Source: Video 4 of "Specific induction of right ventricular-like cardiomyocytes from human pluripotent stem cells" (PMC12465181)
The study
The authors differentiate human pluripotent stem cells into heart muscle cells in a dish, by GSK3β inhibition followed by Wnt inhibition. They test whether adding insulin or BMP inhibitors early, during mesoderm formation, changes which type of cardiac progenitor and cardiomyocyte forms, and compare the resulting cells.

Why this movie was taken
It shows the treated culture, and its companion, Video 3, shows untreated control cardiomyocytes. Cardiomyocytes derived from human induced pluripotent stem cells are filmed; dorsomorphin, a BMP receptor inhibitor that also inhibits AMPK, was added on differentiation day 0 (1 µmol/L, removed on day 1, in the main experiments). It is a single panel of transmitted-light, phase-contrast-looking images with no fluorescent marker, so colours report nothing specific. The methods say cardiomyocyte videos were taken on an Olympus IX71 microscope. The exact iPSC line, day of filming, frame interval and scale are not stated, and no clock or scale bar is visible. Some of the 349 frames are repeats.

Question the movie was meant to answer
Do these cells contract spontaneously, and if so, how often and with what pattern across the field?

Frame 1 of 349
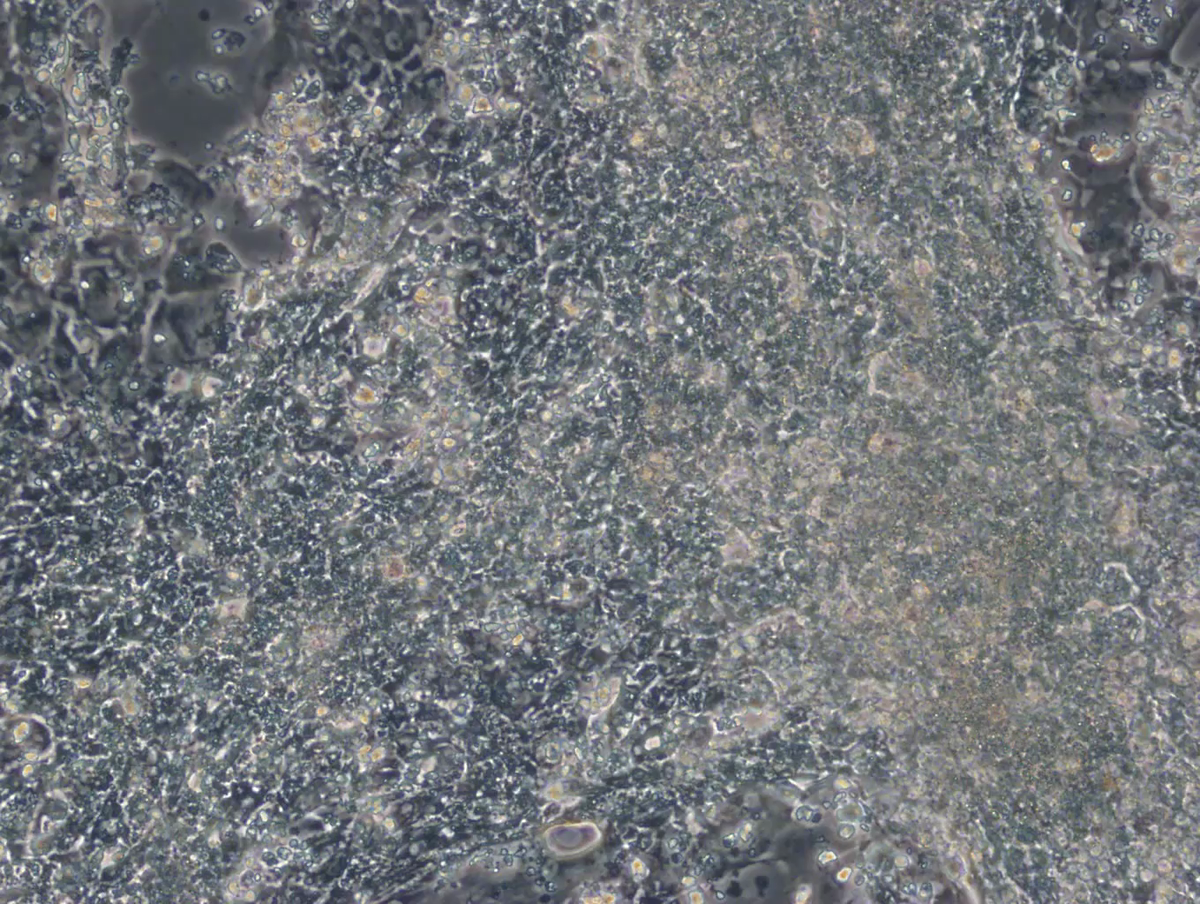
The differentiated cells have built a dense, nearly continuous sheet, packed so tightly that individual outlines are hard to follow. It is thick enough in places to blur the phase contrast, and thins at its margins into cell-poor gaps where a few flat cells and rounded, refractile bodies, probably dying cells or debris, lie. Without a marker, I cannot tell cardiomyocytes from the fibroblast-like or other cells that usually accompany them.

In iPSC-derived cardiomyocytes generally, pacemaker-like depolarization, driven by membrane currents and calcium release from the sarcoplasmic reticulum, triggers an action potential. Calcium entry through L-type channels releases more stored calcium, which binds troponin and lets myosin pull on actin; calcium reuptake then relaxes the cell. Gap junctions pass the depolarization on, so a well-coupled sheet twitches nearly as one, while poorly coupled islands keep separate rhythms.

Dorsomorphin acted long before this, blocking BMP receptors (and AMPK) as mesoderm formed, when BMP level helps set which cardiac progenitors arise. The movie asks whether their descendants beat unprompted, how often, and whether together. This single frame cannot say whether the sheet is resting or shortened; it serves as the reference position against which cell displacement, the only readout of contraction here, can be judged.

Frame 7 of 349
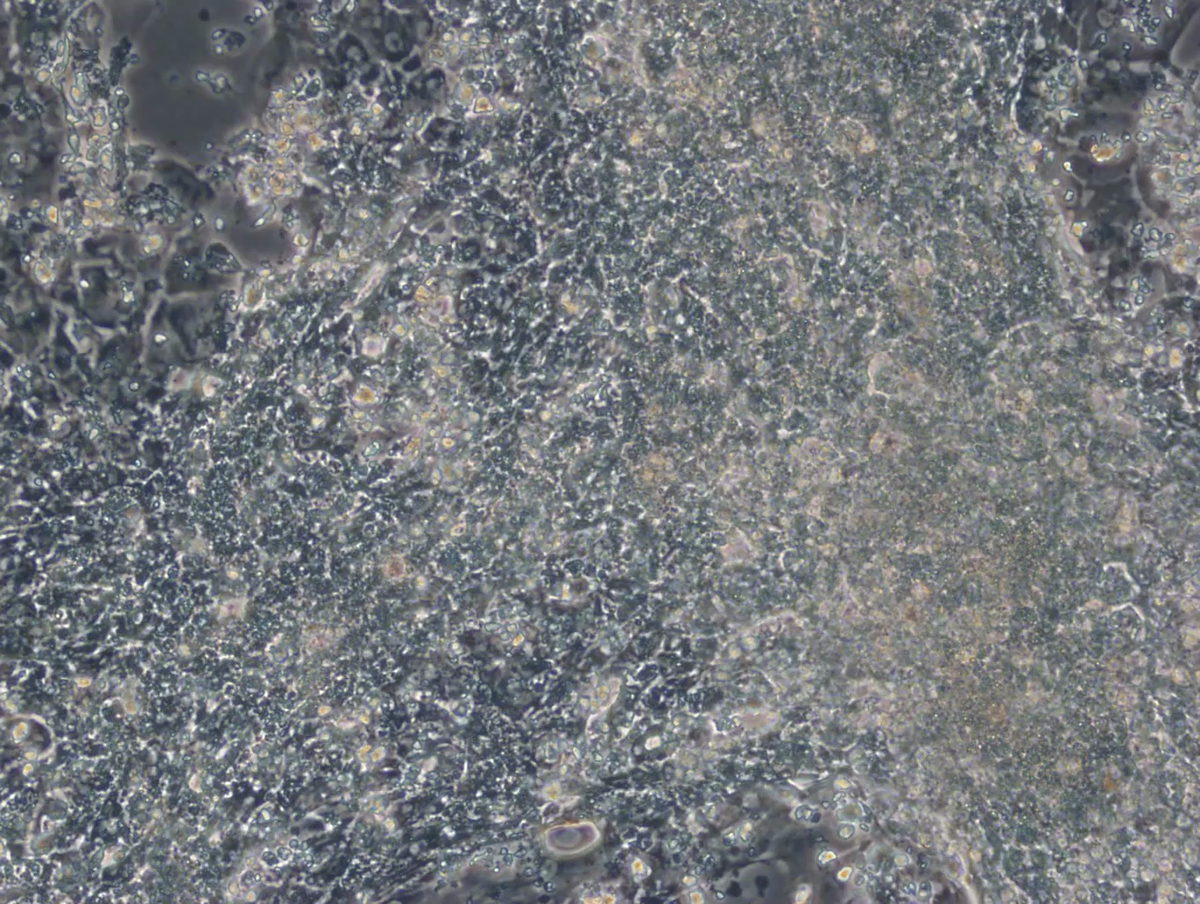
The sheet begins to contract almost at once. Between the first frame and the second, cells across roughly four fifths of the sheet shift, and the shift is still there at the current frame. Just inside the upper-left gap the pale rounded cell is pulled toward the gap, the large oval cell beside the lower gap moves sideways, and the large round cell near the lower-left margin moves outward. The shifts are small, at most a few percent of a large cell's length, but they differ in direction from cell to cell while debris on the bare floor of the gap stays still, so neither stage drift nor a uniform refocus explains them.

This is what a calcium-triggered upstroke should look like: some cardiomyocytes shorten quickly and drag their neighbours through shared junctions, so that small patches compress while others stretch. Near-simultaneous onset over the field suggests that one action potential has spread through a coupled sheet. The frames after the jump repeat a single camera image, so the stillness since then is not a measured plateau. Until the cells go back, a contraction is the best reading and not a proven one.

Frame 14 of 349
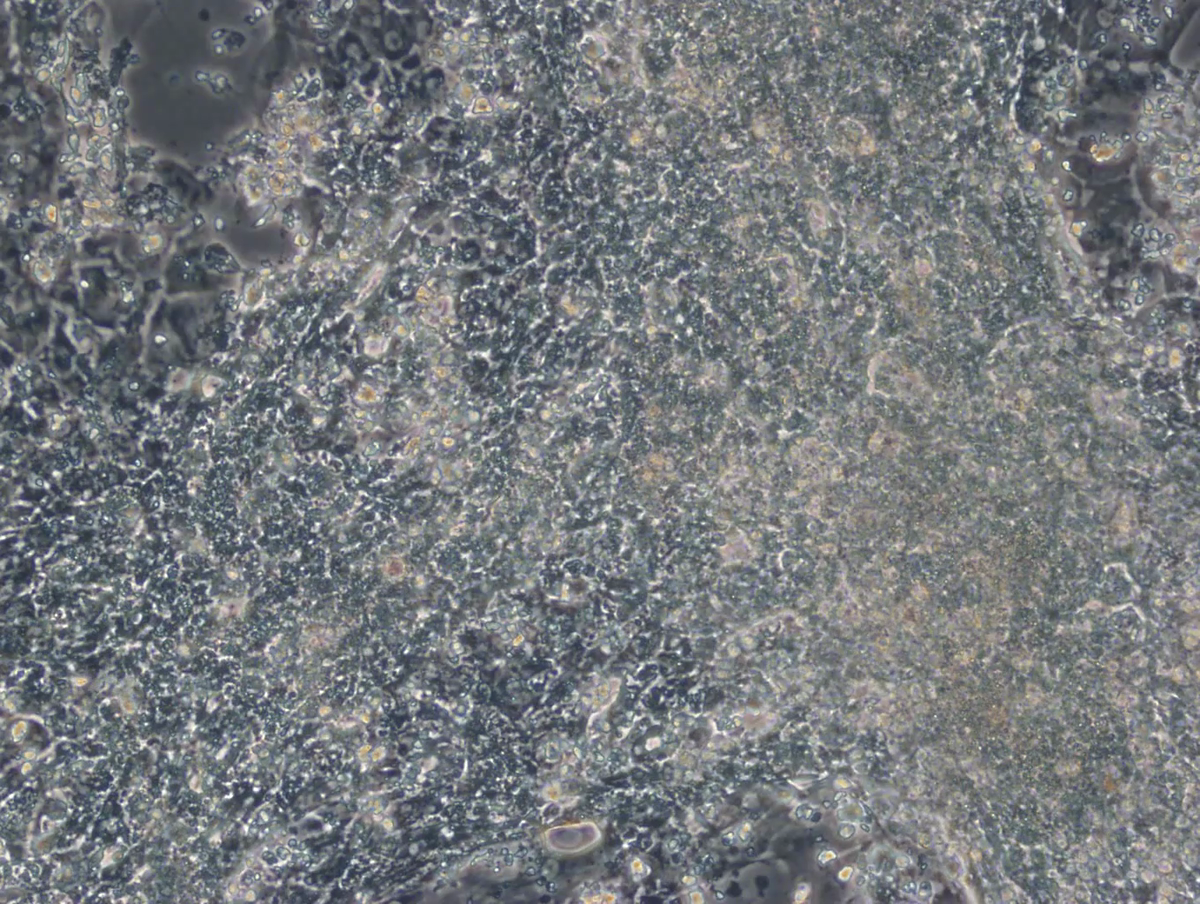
The contraction spreads and reaches its fullest extent so far. The large round cell near the lower-left margin moves about twice as far as before, by some three percent of its width, and dense cells around it now shift strongly too. The pale rounded cell inside the upper-left gap reverses, from being drawn toward the gap to being drawn away from it, and the thin dark cell at the gap's edge is tugged along.

The upper part of the sheet and its border with the right-hand gap had already moved almost fully in the preceding image, whereas the lower-left margin had covered about two thirds of its path. Excitation probably arrives later there, or the cells there build force more slowly. The reversal of the pale cell fits a tug of war: the neighbours on one side pulled first, and those on the other side have since engaged more myosin and won. Passive and active cells cannot be told apart by displacement alone, and the release that would complete a beat has not come yet.

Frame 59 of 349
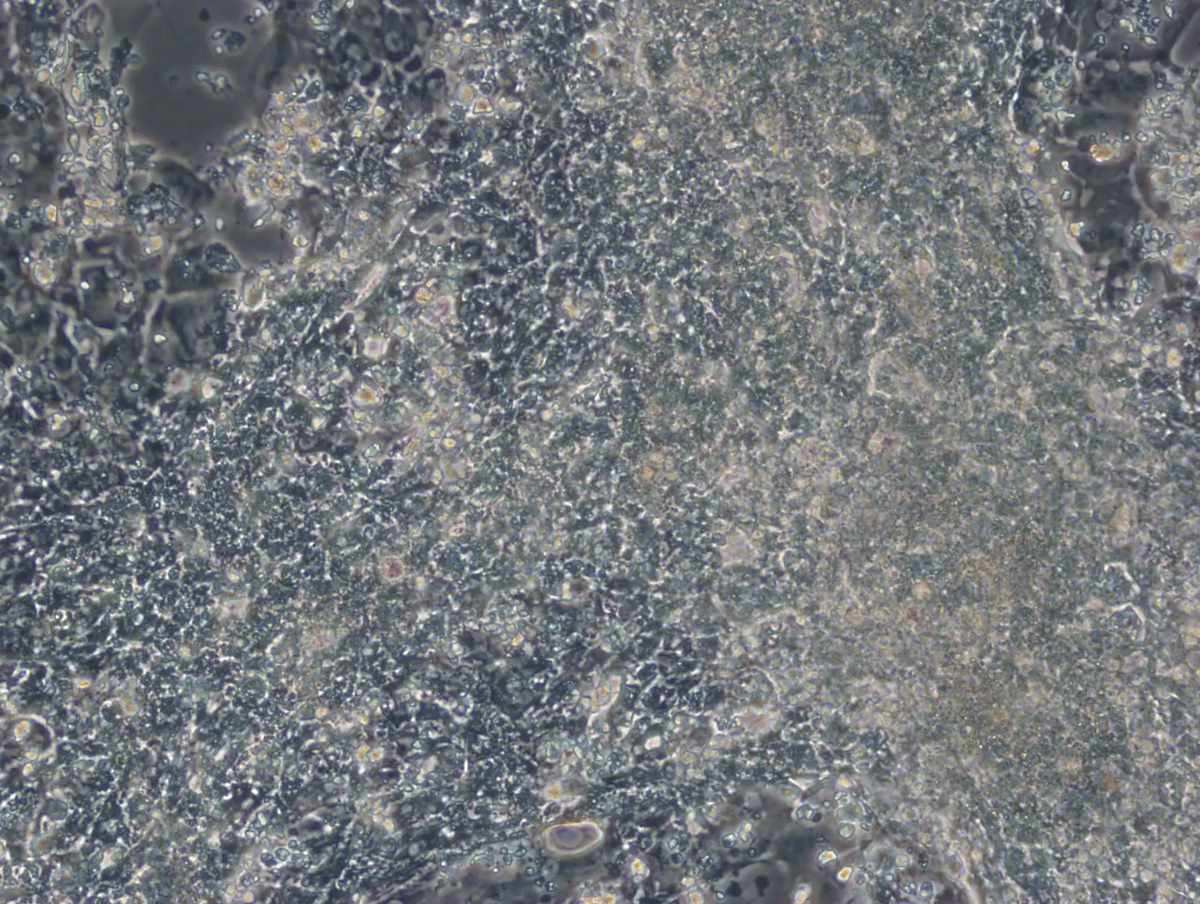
The sheet stays contracted throughout this stretch but rearranges its tension. Average displacement falls by about a third over the first thirty or so frames and then levels off instead of returning to rest. Cells inside the upper-left gap slip most of the way back, while the large round cell near the lower-left margin swings past its starting position and the small rounded cell deeper in the left side is drawn progressively farther. By the current frame the pattern of displacements hardly resembles the one just after onset.

Some cardiomyocytes are therefore probably relaxing while others still hold force and pull the loosened neighbours toward them. Sustained shortening of this kind would fit a long action-potential plateau that keeps calcium entering, slow calcium removal, or both. In other iPSC-derived cardiomyocyte sheets, relaxation has a fast and a slow phase, with the fast one already during the plateau (PMC7511828). Nothing here reports voltage or calcium, so the cause is a guess.

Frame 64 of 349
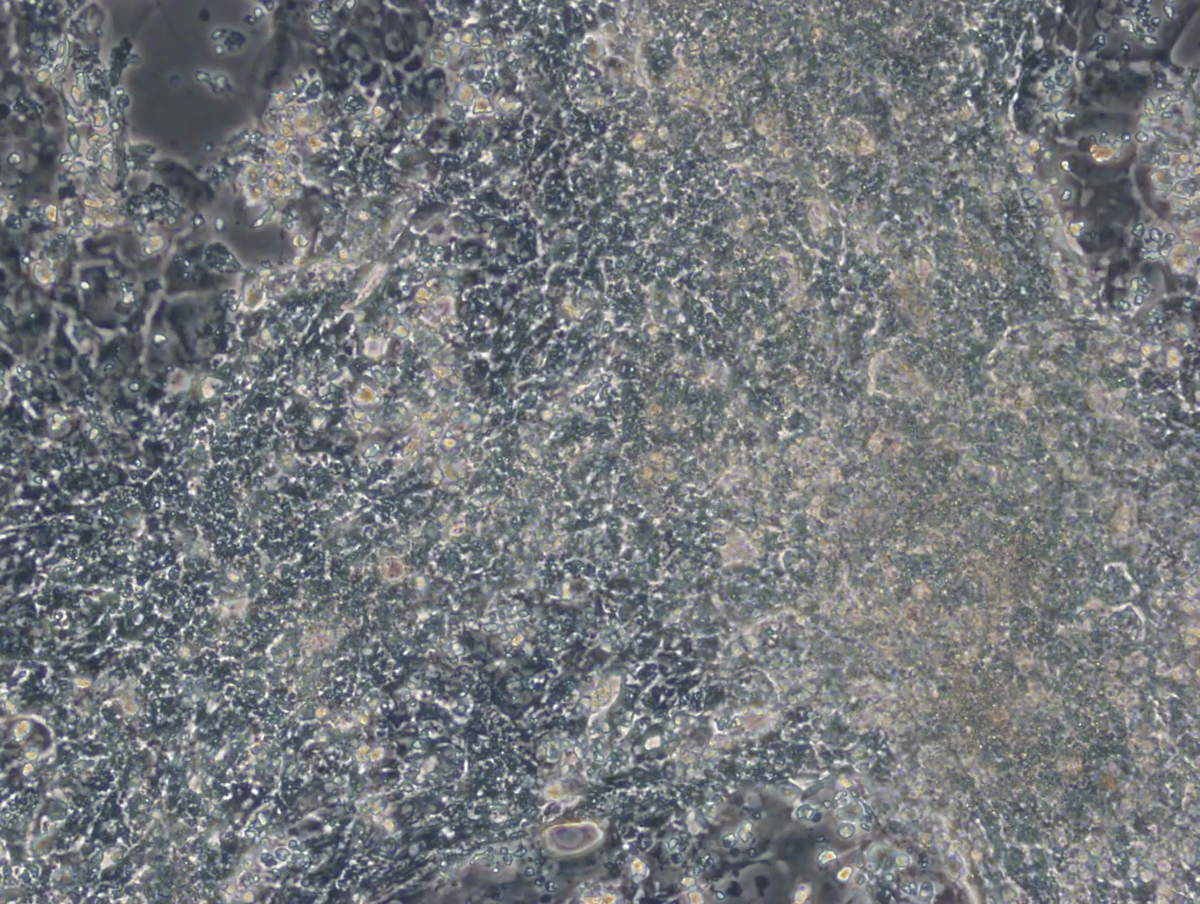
The sheet holds its contraction without visible change over these few frames. The pale flattened cell, the small rounded cell and the large round cell on the left side all remain displaced from where they began, and none drifts farther or starts back. The cells are not at rest: the mechanically quiet picture is the late, held part of the contraction.

To keep a sheet in this position, some myosin heads must stay attached, so calcium in at least part of the cells is probably still above its resting level. These frames repeat the last camera image, however, so they cannot show whether tension was steady or wavered between exposures.

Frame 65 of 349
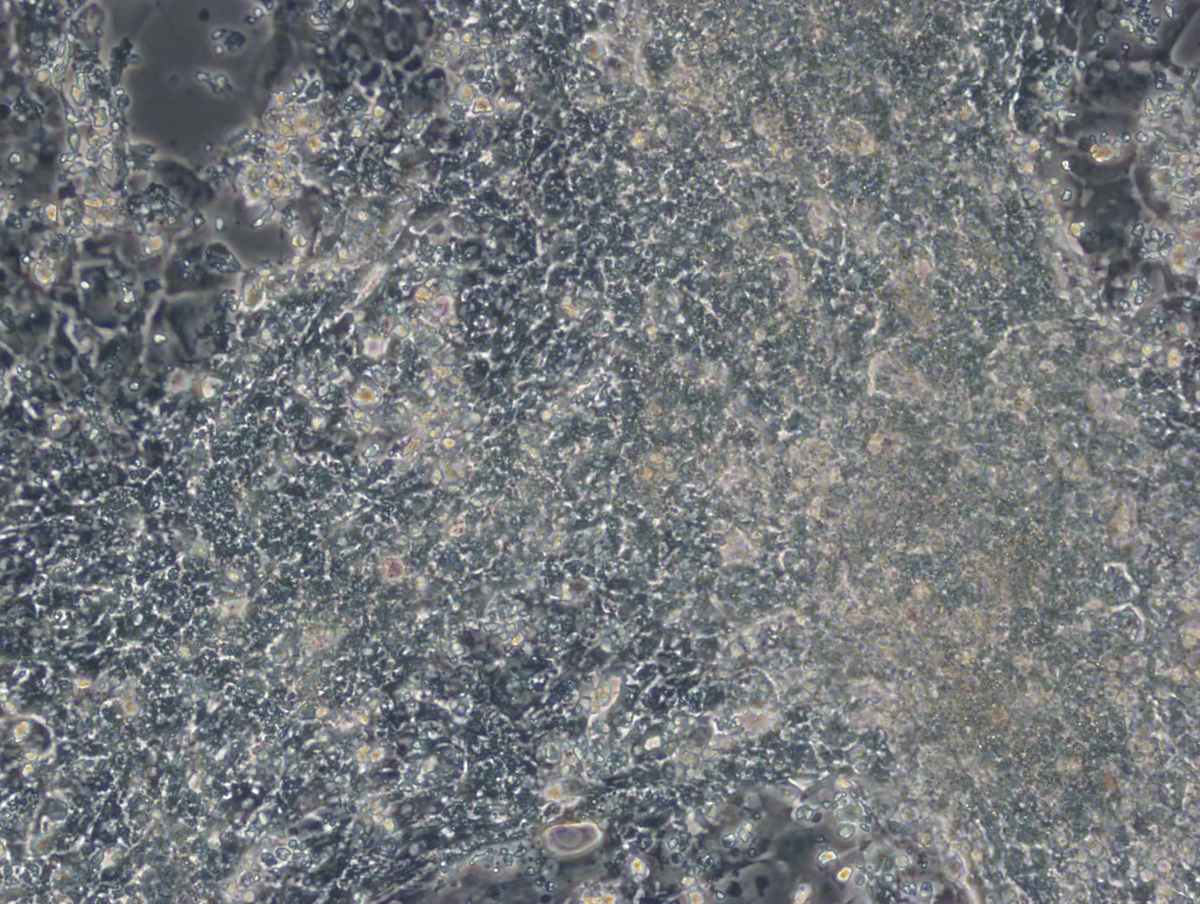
The sheet relaxes: within a single frame step more than half of the remaining displacement disappears over nearly the whole field. The pale flattened cell, the large round cell near the lower-left margin and the cells inside the upper-left gap all move back toward the positions they held in the first frame, and only about a fifth of the sheet is still clearly displaced. The small rounded cell on the left side lags behind the others.

This completes the essential sequence of a beat: abrupt onset, held shortening, and release. The release comes 63 frames after onset and is steep after the long hold, as if repolarization ended calcium entry and the remaining cross-bridges let go at about the same time across the coupled sheet. The crisper look of granules and borders comes from cells returning to their resting positions and focus. Spontaneous beating is now well supported, although one beat gives no rate.

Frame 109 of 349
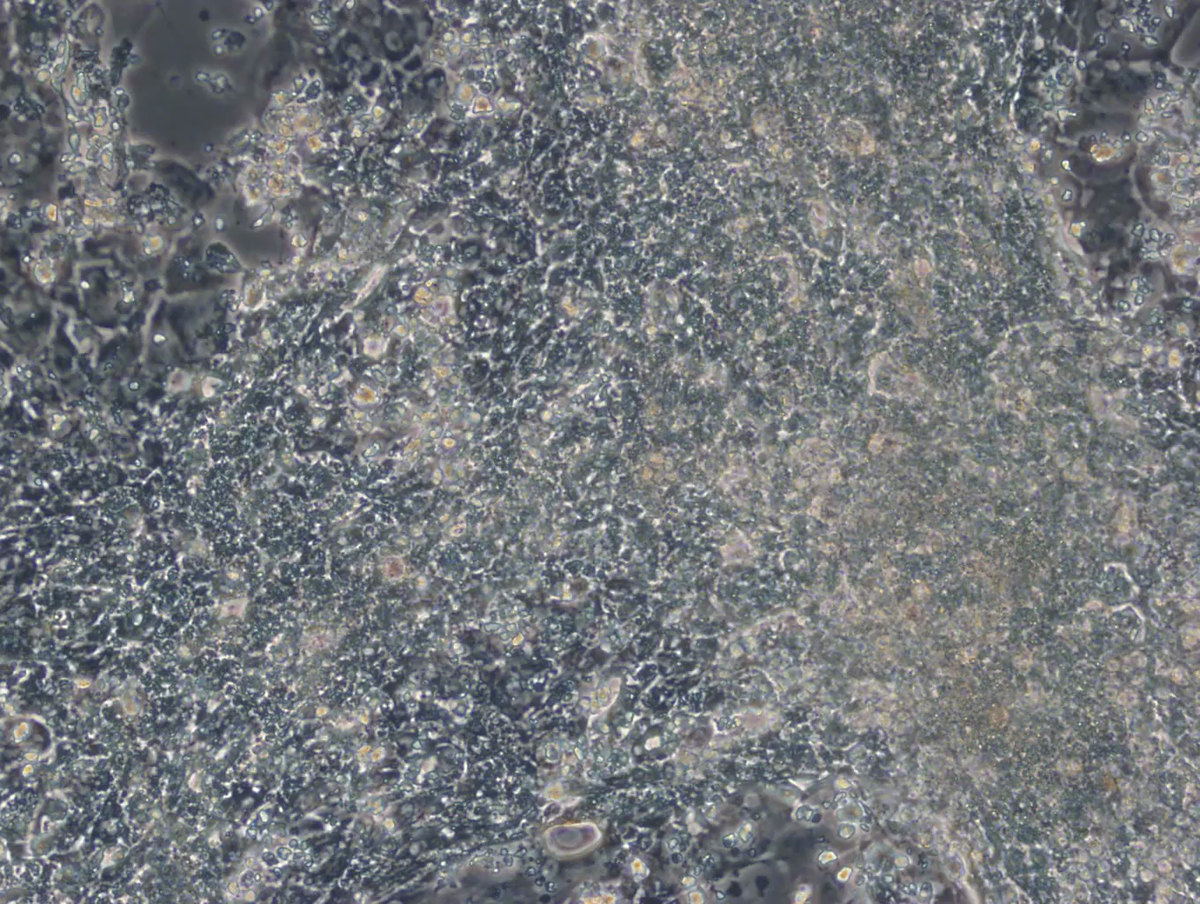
The sheet finishes relaxing and then rests. Within about seven frames of the release the last laggards, including the small rounded cell on the left side and the dense cells around it, have come back, so that every part of the sheet lies close to its position in the first frame. From there to the current frame the pale flattened cell, the large round cell near the lower-left margin and the streaks of bright cell borders keep their places.

The first contraction therefore lasted about 63 to 70 frames, and the cardiomyocytes are now in diastole, with calcium pumped back and few cross-bridges attached. The dense lower-left part was the last to let go, as it had been the last to move, which suits a later-activated or slower-relaxing region. The elastic return to nearly the same positions shows that the contraction deformed the sheet without tearing it or making cells slide past one another.

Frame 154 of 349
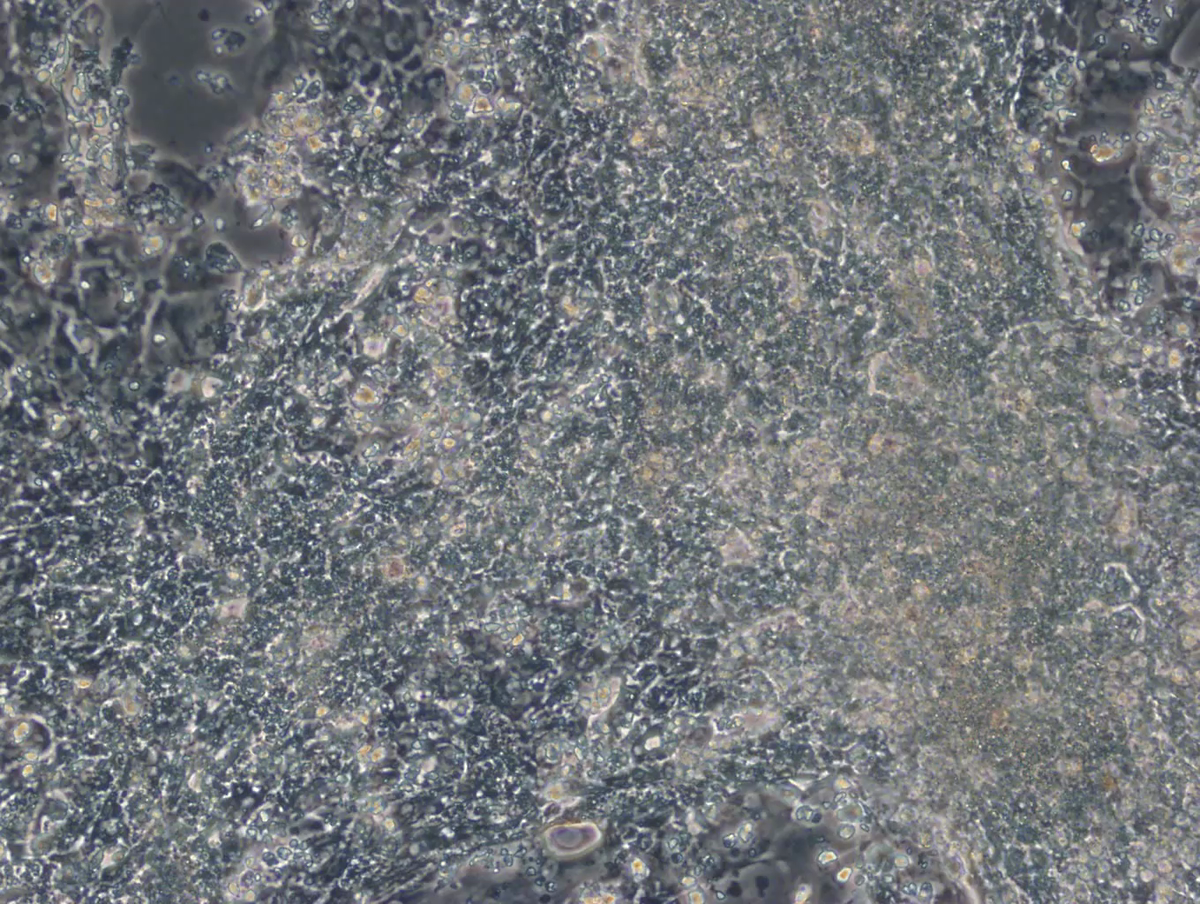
The sheet stays at rest for this whole stretch. The spindle-shaped cell and the pale rounded cell inside the upper-left gap, the flat cells at the gap and the large round cell near the lower-left margin all keep their resting positions, and no patch shifts even as much as it did in the held part of the contraction.

The diastolic interval has now lasted some 80 frames, longer than the contraction before it. That is what a slow intrinsic pacemaker should give: the cells that lead the rhythm must drift slowly to threshold before the next action potential can fire. The stillness also serves as a check on the earlier movement, because it shows how little the image changes when the cells are not contracting. With only one beat behind us, the rhythm is still unknown.

